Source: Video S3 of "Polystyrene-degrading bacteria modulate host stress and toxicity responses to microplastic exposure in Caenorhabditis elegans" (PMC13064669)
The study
The authors feed the nematode Caenorhabditis elegans one of three bacteria, with or without 1-µm polystyrene microspheres (Mi-PS), and test how the bacterial strain and the particles affect the worms. Enterobacter hormaechei LG3 and Bacillus amyloliquefaciens SCGB1 were earlier shown to degrade polystyrene; Escherichia coli OP50, the standard laboratory food, does not.

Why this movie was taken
It shows representative locomotion on NGM agar plates after 100 h of exposure, which began with synchronised L1 larvae at 25 °C. The worms are probably strain AU37 (hypersensitive to stress), the main strain used, but the legend does not say. There are six low-magnification panels with no fluorescent marker: A, B, LG3; C, D, SCGB1; E, F, OP50. The left column is without Mi-PS, the right with 10 mg/L Mi-PS. Yellow boxes surround individual worms; yellow arrows point to some worms in B and F; the legend explains neither. Scale bar 1000 µm. Frame interval and playback speed are not stated. A pause symbol over panel F in the first frame is a player overlay.

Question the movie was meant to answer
How do the worms move and how large are they in each combination of bacterial diet and Mi-PS, and do the panels differ?

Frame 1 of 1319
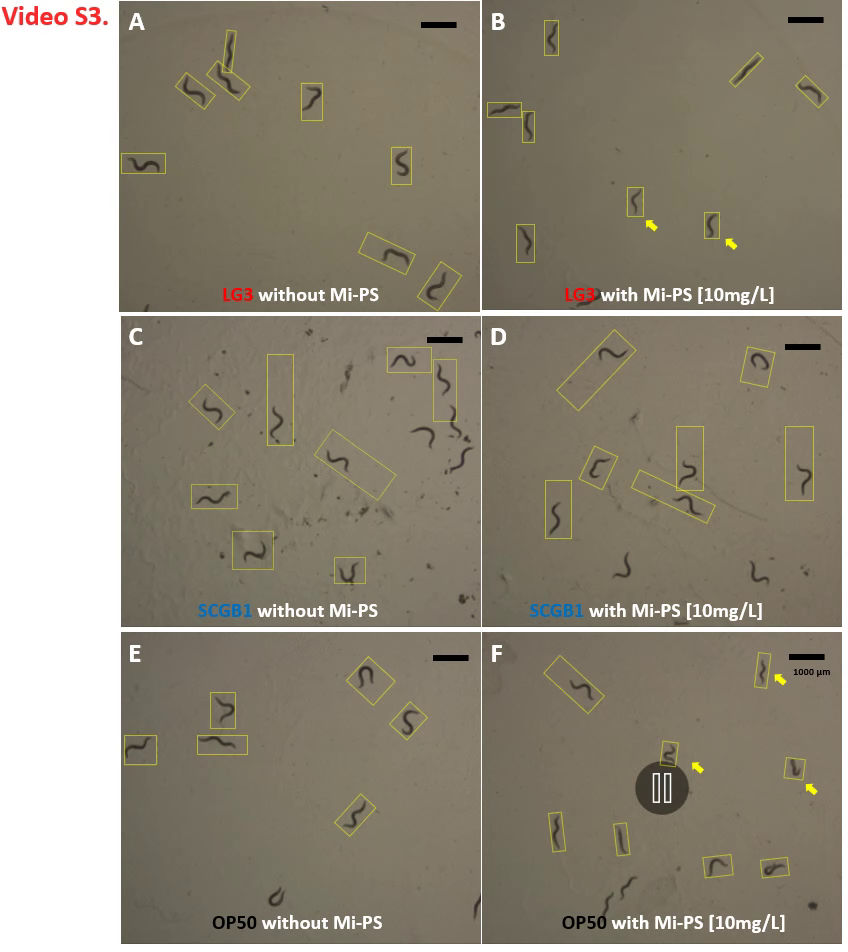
Each panel holds freely crawling C. elegans on agar. A worm moves by passing dorsoventral bends along its body: cholinergic motor neurons contract body-wall muscle on one side while GABAergic neurons relax the other, and stretch feedback helps carry the wave along. The same animals feed by pharyngeal pumping, and 1-µm beads are close enough to bacterial size to be swallowed with food. Diet and particles could therefore alter growth, through nutrition or gut stress, and movement, through energy supply, muscle or nerve function, or the drive to search for food.

Growth already differs. Without Mi-PS, worms on all three diets are about 1.2 mm long. With Mi-PS, SCGB1 worms are as long, but LG3 and OP50 worms average only about 0.9-0.95 mm and cover about a third less area, so they are thinner as well as shorter. The arrowed worms are mostly extreme cases (about 0.7-0.9 mm), not the only small ones; tight folding makes one on OP50 look shorter still. This assumes the scale bars are right. I see no obvious brood. If these are AU37, that fits its glp-4 mutation, which blocks germline proliferation at 25 °C (PMC4683644), although hatchlings could be missed.

A still cannot show speed. Several SCGB1 boxes extend well beyond the worm, probably enclosing its coming path, whereas most boxes in the other panels fit closely; the movement must test this.

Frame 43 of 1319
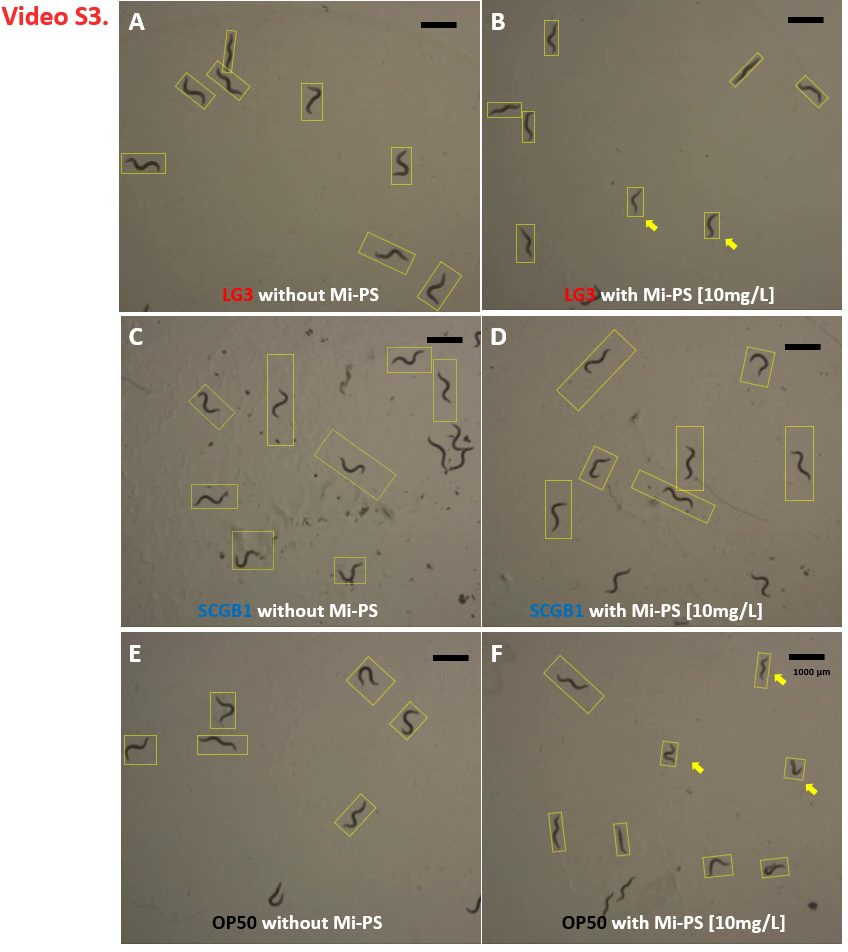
The SCGB1-fed worms are passing bending waves along the body and turning them into travel, with or without Mi-PS. Most of the gain, however, comes in one step: after a brief hold, animals in every panel change posture together and the SCGB1 travellers jump about 0.2-0.4 mm. No muscle wave does that in all animals at once, so part of the clip was probably skipped. After it the crawling is continuous: SCGB1 travellers advance a further 0.1-0.2 mm along their long boxes, supporting the idea that those boxes enclose a path, and an unboxed worm without Mi-PS joins its neighbours.

On LG3 and OP50, most worms hold nearly the same place. The exceptions are one on LG3 without Mi-PS, which shifts slightly, and one on OP50 with Mi-PS, which covers about 0.13 mm, much like an SCGB1 traveller. The arrowed worms barely move.

The contrast so far follows diet more than particles. Staying put need not mean weak muscle: in other studies, worms dwell more on high-quality food and roam more on low-quality food (PMC3610905), so SCGB1 may promote roaming, or its worms may simply be fitter.

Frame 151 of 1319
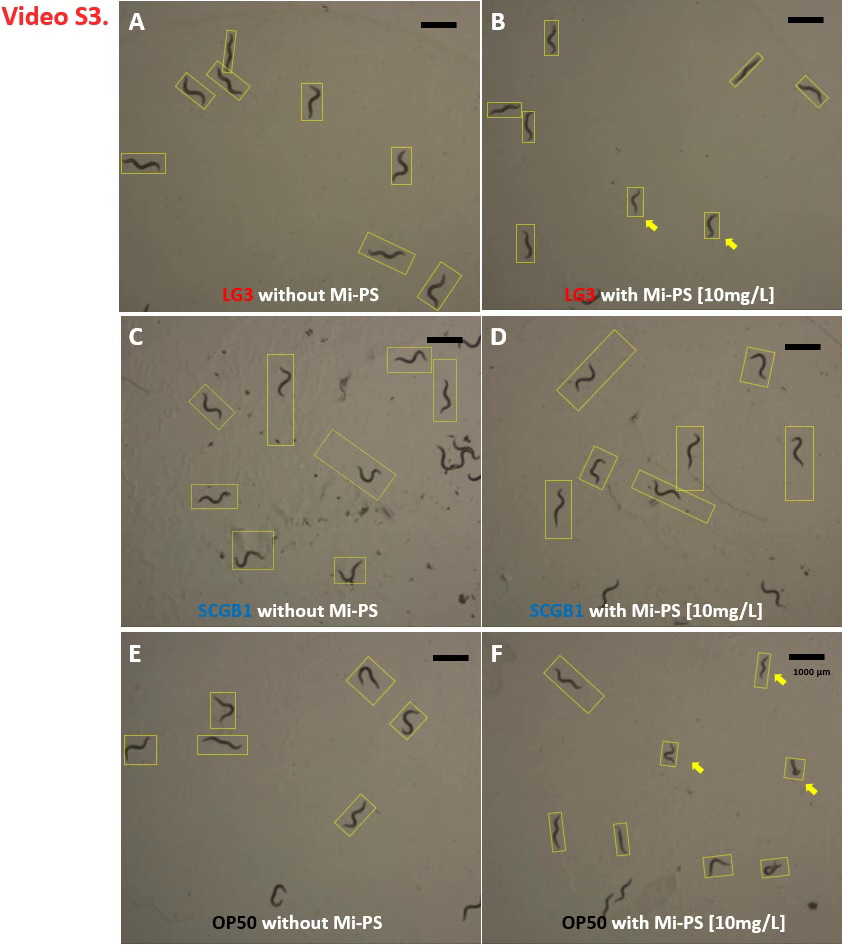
The SCGB1-fed worms keep crawling steadily, with or without Mi-PS. In several, bends pass along the body while the whole animal travels roughly 0.3-0.7 mm along its long box, so muscle contraction is being turned into traction against the agar rather than just flexing in place. Not all of them run: without particles, one in a compact tilted box halts and then moves back the way it came by about 0.15 mm, its bends now sliding the other way along the body. That is a switch of travel direction, probably between the forward and backward motor circuits. Unboxed worms with Mi-PS also move, so the activity is not limited to the boxed animals.

On LG3 and OP50, most worms reshape slightly or creep. The OP50 worm with Mi-PS that had been moving at an SCGB1-like pace slows markedly early on, so it was able to run and then stopped. One unboxed OP50 worm without particles closes from a hook into a C while staying put, so it can still bend strongly. This fits dwelling, although weaker propulsion remains possible. The arrowed worms remain small and nearly stationary.

The difference therefore still follows diet, with no clear particle effect on SCGB1.

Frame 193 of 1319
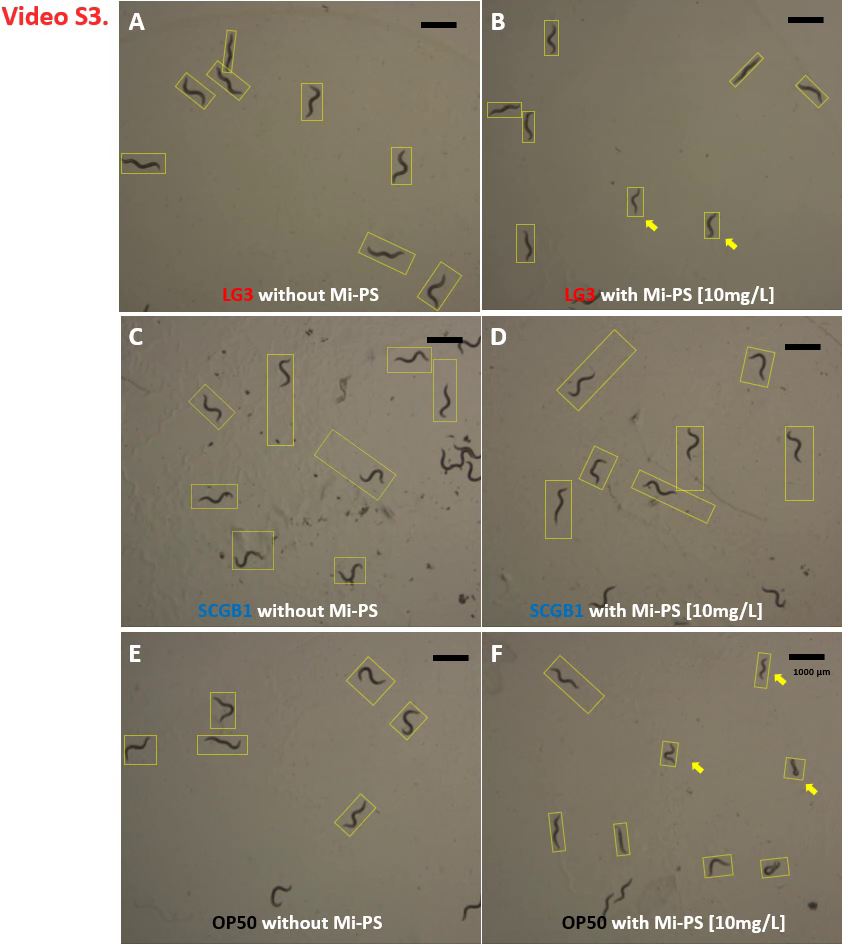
The SCGB1-fed worms, with or without Mi-PS, keep running in the same direction, each new bend replacing the last. In the longest boxes they advance roughly another 0.15-0.25 mm, many now nearing one end, which strengthens the reading that the boxes enclose paths. The travellers do not reverse, though the compact-box worm without particles that turned back keeps moving slowly the other way. Sustained forward runs probably reflect continued drive from the forward command interneurons to B-type motor neurons. Unboxed worms with Mi-PS and the cluster without it also reshape.

The non-travelling diets now look less alike. On OP50 without Mi-PS, one boxed worm unfolds from an arch into an S as a new opposite bend enters at one end and the arch slides along the body, and the unboxed C-shaped worm opens in a similar way. Both stay almost in place, so their muscles can bend deeply and reverse curvature. That fits dwelling better than general paralysis. With Mi-PS, one OP50 worm creeps along its box and an arrowed one refolds slightly. LG3 worms barely change on either treatment; whether they are quiescent, sated or impaired cannot be told without a touch test or pumping rate.

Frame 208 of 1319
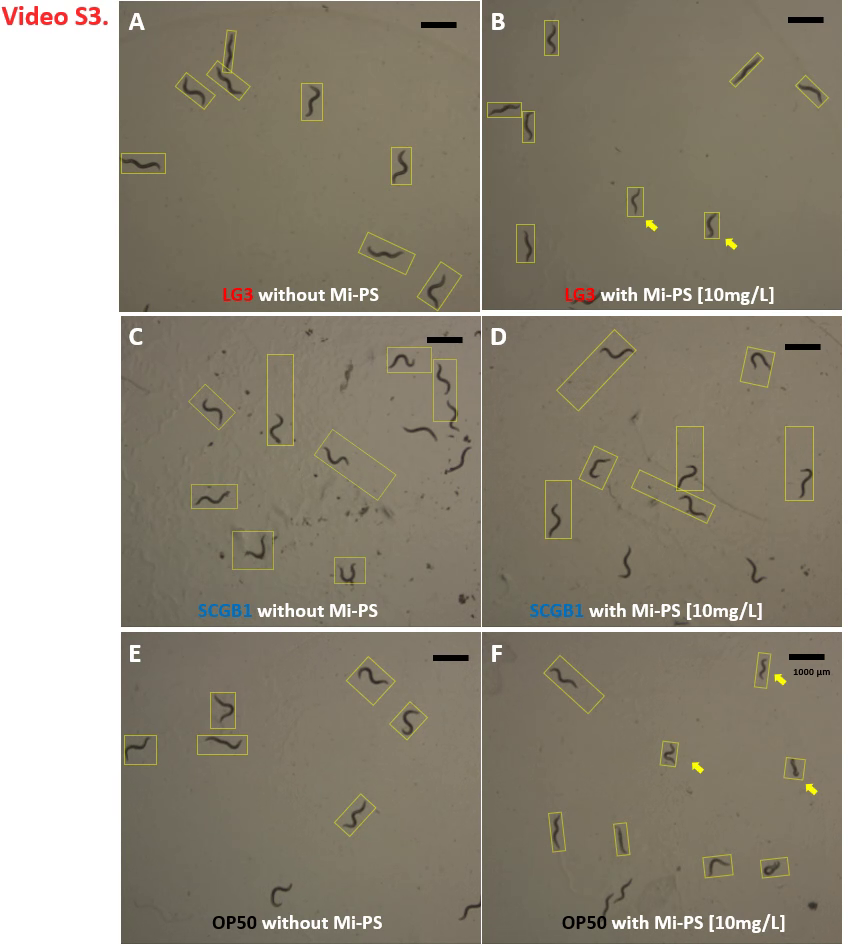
The SCGB1-fed worms have not suddenly run: in both treatments the worms in the long boxes switch together, in one step, to the opposite end, by up to about 1.7 mm, and the tangled group without Mi-PS is apart at the same moment. No crawling wave could do that in so many animals at once, so these two clips have almost certainly restarted. Up to that step the travellers crawl at an unchanged pace, so the runs are cut off by the end of the clip, not ended by the worms.

The offset is still informative. If it spans one clip, the fastest worms travel roughly 1-1.7 mm, up to more than a body length, with or without particles, while most compact-box worms change bend or move less than 0.4 mm. Later passes would show the same runs again, not new ones or reversals.

LG3 and OP50 worms do not jump here. The OP50 worm that was an arch goes on unfolding across the SCGB1 restart, so its clip is running independently, and LG3 worms stay as still as before. Comparing diets by distance alone still requires matched recording times.

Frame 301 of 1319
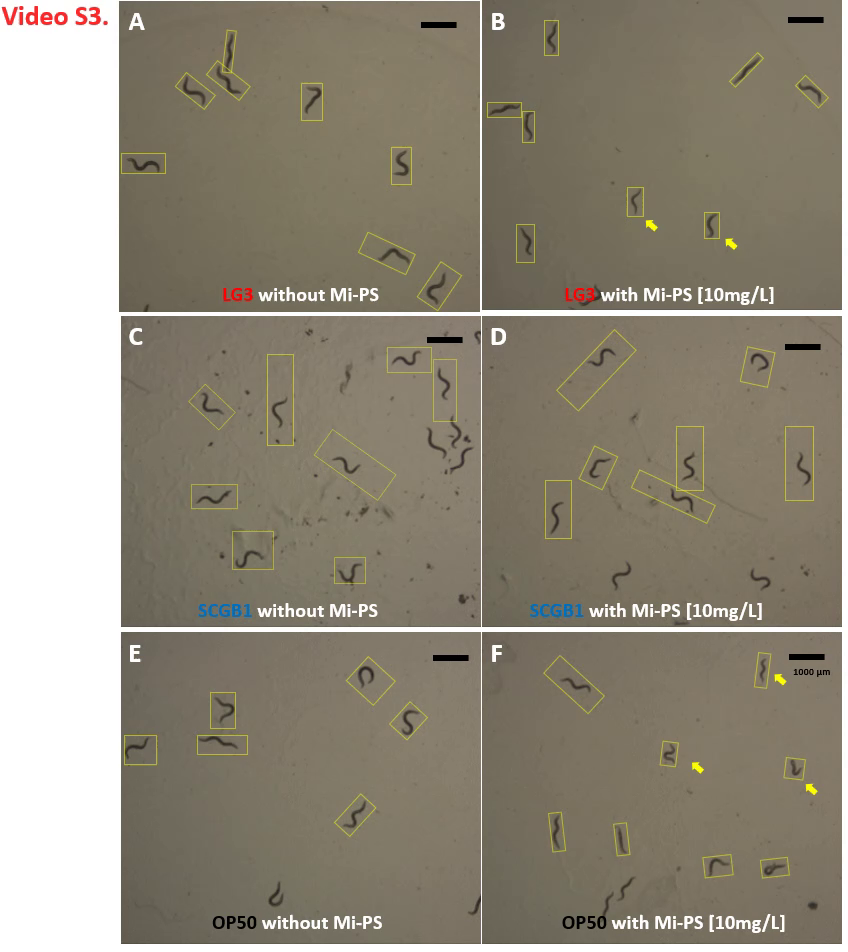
The SCGB1-fed worms are again turning body bends into forward travel, but this is the same run replayed. With or without Mi-PS, worms in the longest boxes cover up to about 0.4-0.5 mm, and the unboxed worm without particles rejoins its neighbours as before, so these are not independent observations. Compact-box worms are active too: without particles, one unrolls from a hook into a wave and shifts about 0.35 mm; with particles, one curls almost into a ring and reopens in place, like an omega bend that leads to no run.

The other clips also restart, slightly later: OP50 worms without Mi-PS abruptly return to their earlier arch and hook, and one boxed worm on LG3 without Mi-PS and one on OP50 with Mi-PS switch position along their boxes. The loops therefore probably differ little in length, which makes the comparison by diet somewhat fairer, although recording speed remains unknown.

After the restart, most LG3 and OP50 worms stay in place. The OP50 worm with Mi-PS is an exception, running roughly 0.3 mm at a pace within the SCGB1 range, so neither that diet nor the particles abolish propulsion in every animal. Low travel in the rest could be dwelling or weakness.

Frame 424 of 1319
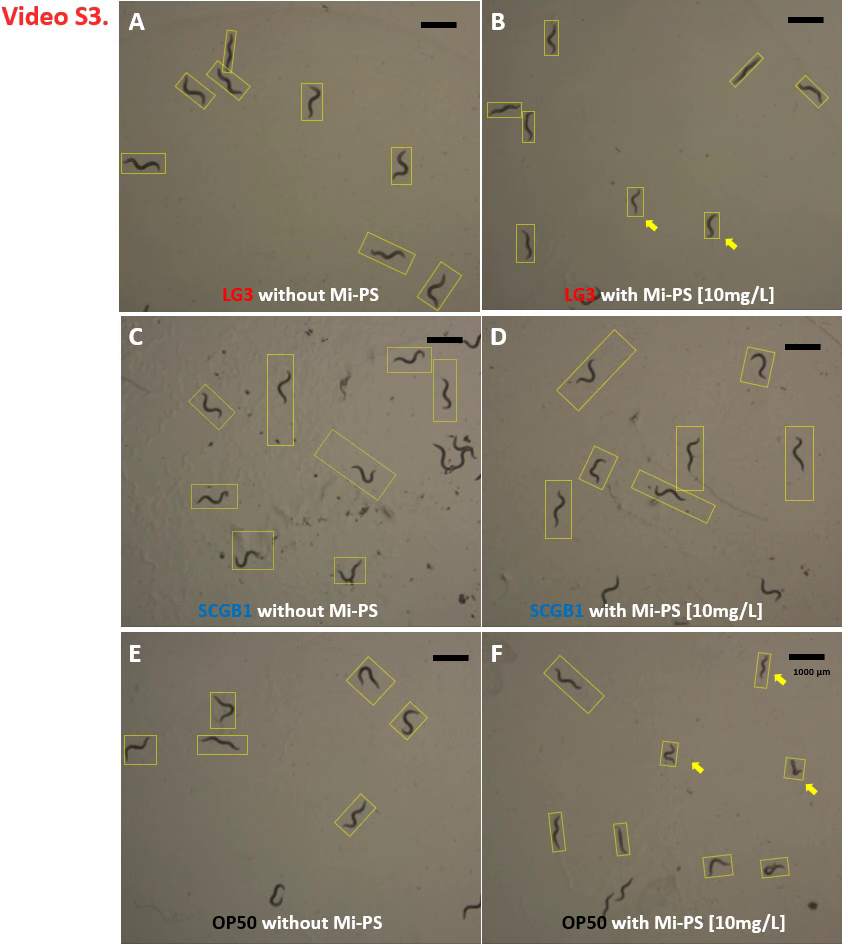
The SCGB1-fed worms keep up forward runs by continually renewing the bending wave. With or without Mi-PS, the fastest travel roughly 0.5-0.7 mm along their boxes, and the unboxed worm without particles becomes tangled with its neighbours again. This is the same replayed run, so it adds no new animals. Without particles, one compact-box worm stops about 0.3 mm from its start and heads back, its bends now sliding the opposite way: a change of direction, not just flexing.

On LG3 without Mi-PS, several worms pass bends along, but slowly. One hooked worm relaxes into an S, another changes from an arch to a wave while shifting about 0.2 mm, and the S-shaped ones let their bends slide a fraction of a cycle. With Mi-PS most LG3 worms do not, though one unarrowed worm passes bends along and shifts about 0.1 mm. That hints at a particle effect within this diet, though few animals are shown. On OP50, the arched worm without particles opens; one with particles runs about 0.3 mm and then slows, and the least bent arrowed one shifts about 0.1 mm.

The arrowed LG3 worms remain short although only gently bent, so probably they grew less. On OP50, tight bending still confounds the size of at least one arrowed worm.

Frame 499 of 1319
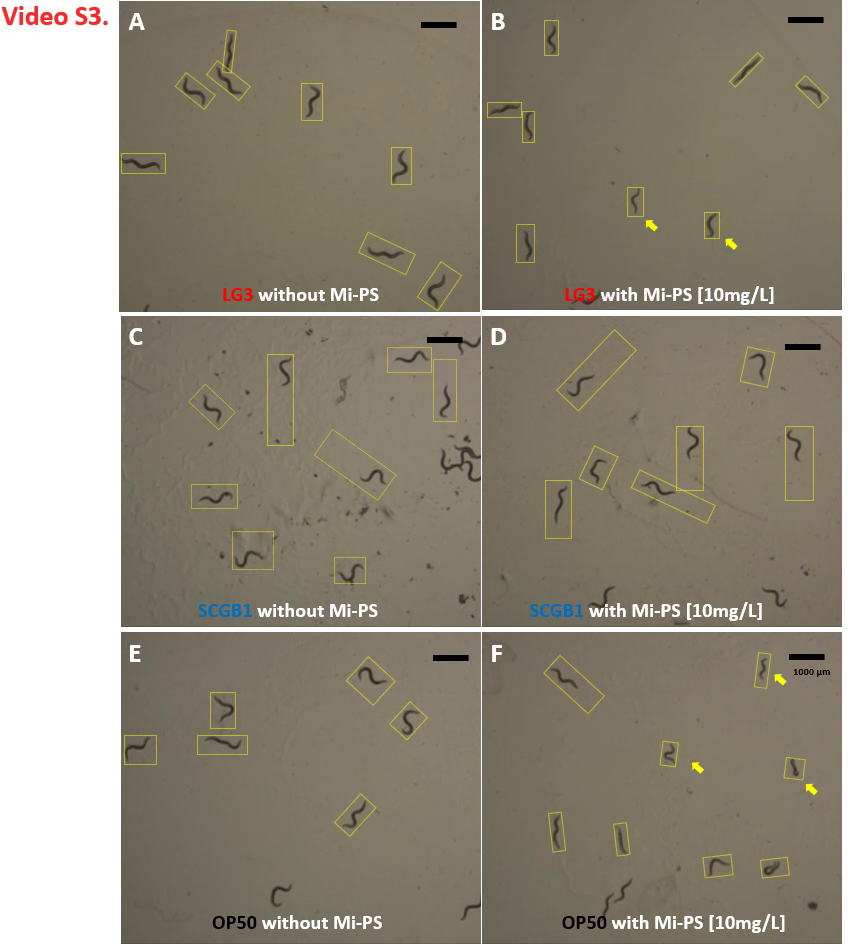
The SCGB1-fed worms continue their forward runs, with or without Mi-PS: those in the longest boxes advance about 0.25-0.45 mm while keeping a full S-wave, so successive bends are still coordinated along the body. The postures and box ends match the earlier pass, so this is the same run replayed.

OP50 shows that deep bending can give little travel. Without Mi-PS, the arched worm unfolds into an S and the unboxed C opens into a hook, both shifting less than 0.1 mm, so muscle on both sides still shortens and relaxes. In each, a new opposite bend enters at one end and pushes the old one along the body, so the wave does propagate, but less than half a cycle of it. Low wave frequency, from dwelling or weak drive, therefore fits better than a broken wave. Another in a long box slides about 0.1 mm. With Mi-PS, the earlier mover now gains under 0.1 mm, one arrowed worm refolds, and the least bent arrowed worm slips back about 0.07 mm with its bends sliding the other way, probably a brief reversal.

LG3 worms with Mi-PS stay essentially still, and those without barely shift, so this stretch does not strengthen the suggested particle effect on LG3.

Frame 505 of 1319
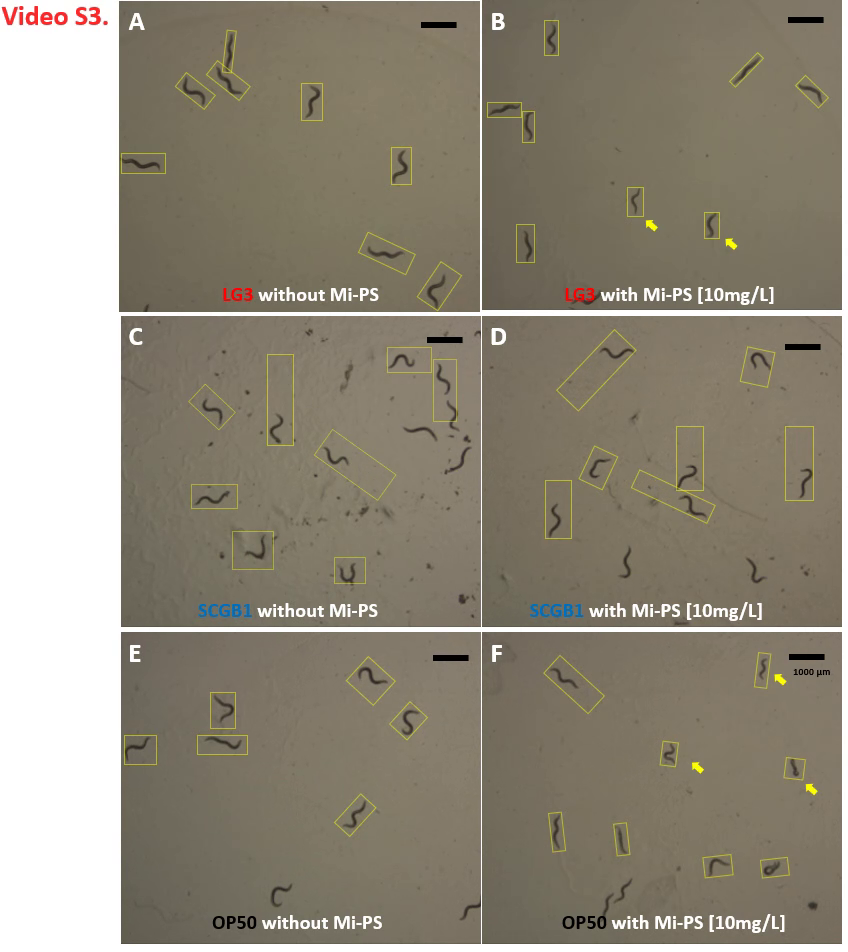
The SCGB1-fed worms did not make this leap by crawling. In both treatments they switch together to the opposite ends of their boxes, up to about 1.7 mm within a few frames, and take up the postures seen after the earlier jump, so the clips have restarted again, after a similar interval. No new behaviour is added.

Comparing the end and start of the run is useful, though. With Mi-PS, two unboxed worms differ in position by roughly 0.9 and 1.2 mm, close to the boxed travellers, so sustained propulsion is not limited to boxed animals. Worms in compact boxes end near where they began, but little net travel is not inactivity: without particles, one had moved out about 0.3 mm and most of the way back. Without particles, several separate worms end the run tangled, joined by one that crawls in from the field edge, which could be chance contact or gathering; one replayed clip cannot tell.

LG3 and OP50 worms show no clear change. The interval is only a few frames and their clips have not restarted, so this stillness says little about muscle or arousal.

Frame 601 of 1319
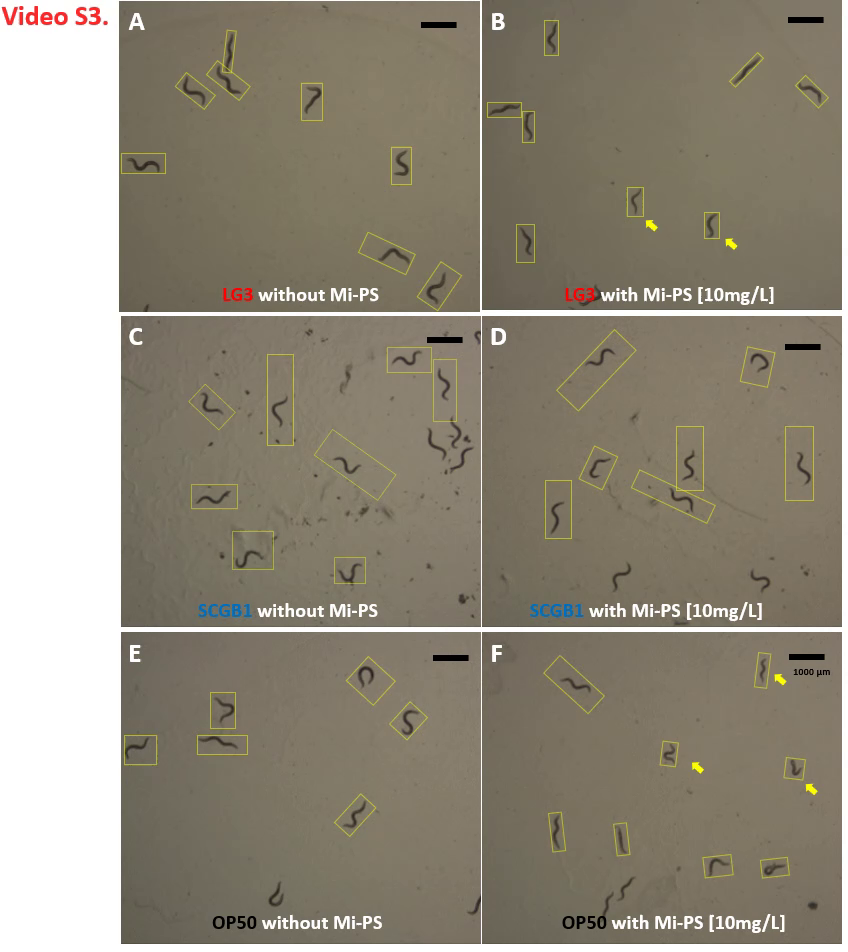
The SCGB1-fed worms begin the same forward run again. With or without Mi-PS, those in the longest boxes gain about 0.4-0.55 mm as each bend is replaced by the next, and the unboxed worm without particles reaches its neighbours as before. Propulsion is uneven within the treatment: with Mi-PS, the C-shaped worm and one in a mid-length box hardly advance, so individual behavioural state may matter alongside diet.

The LG3 and OP50 clips restart shortly after the SCGB1 clips, and separately from each other, which makes their sudden hooks and arches a reset rather than muscle action. Just before it, OP50 worms were still changing shape slowly, so their runs too are cut by the loop. Afterwards, the OP50 arch without particles only rounds slightly. Its deep curve resembles an omega turn, but no reorientation or run follows here. One OP50 worm with Mi-PS covers about 0.3 mm, at a pace within the SCGB1 range; its arrowed neighbours and the LG3 worms with Mi-PS barely move.

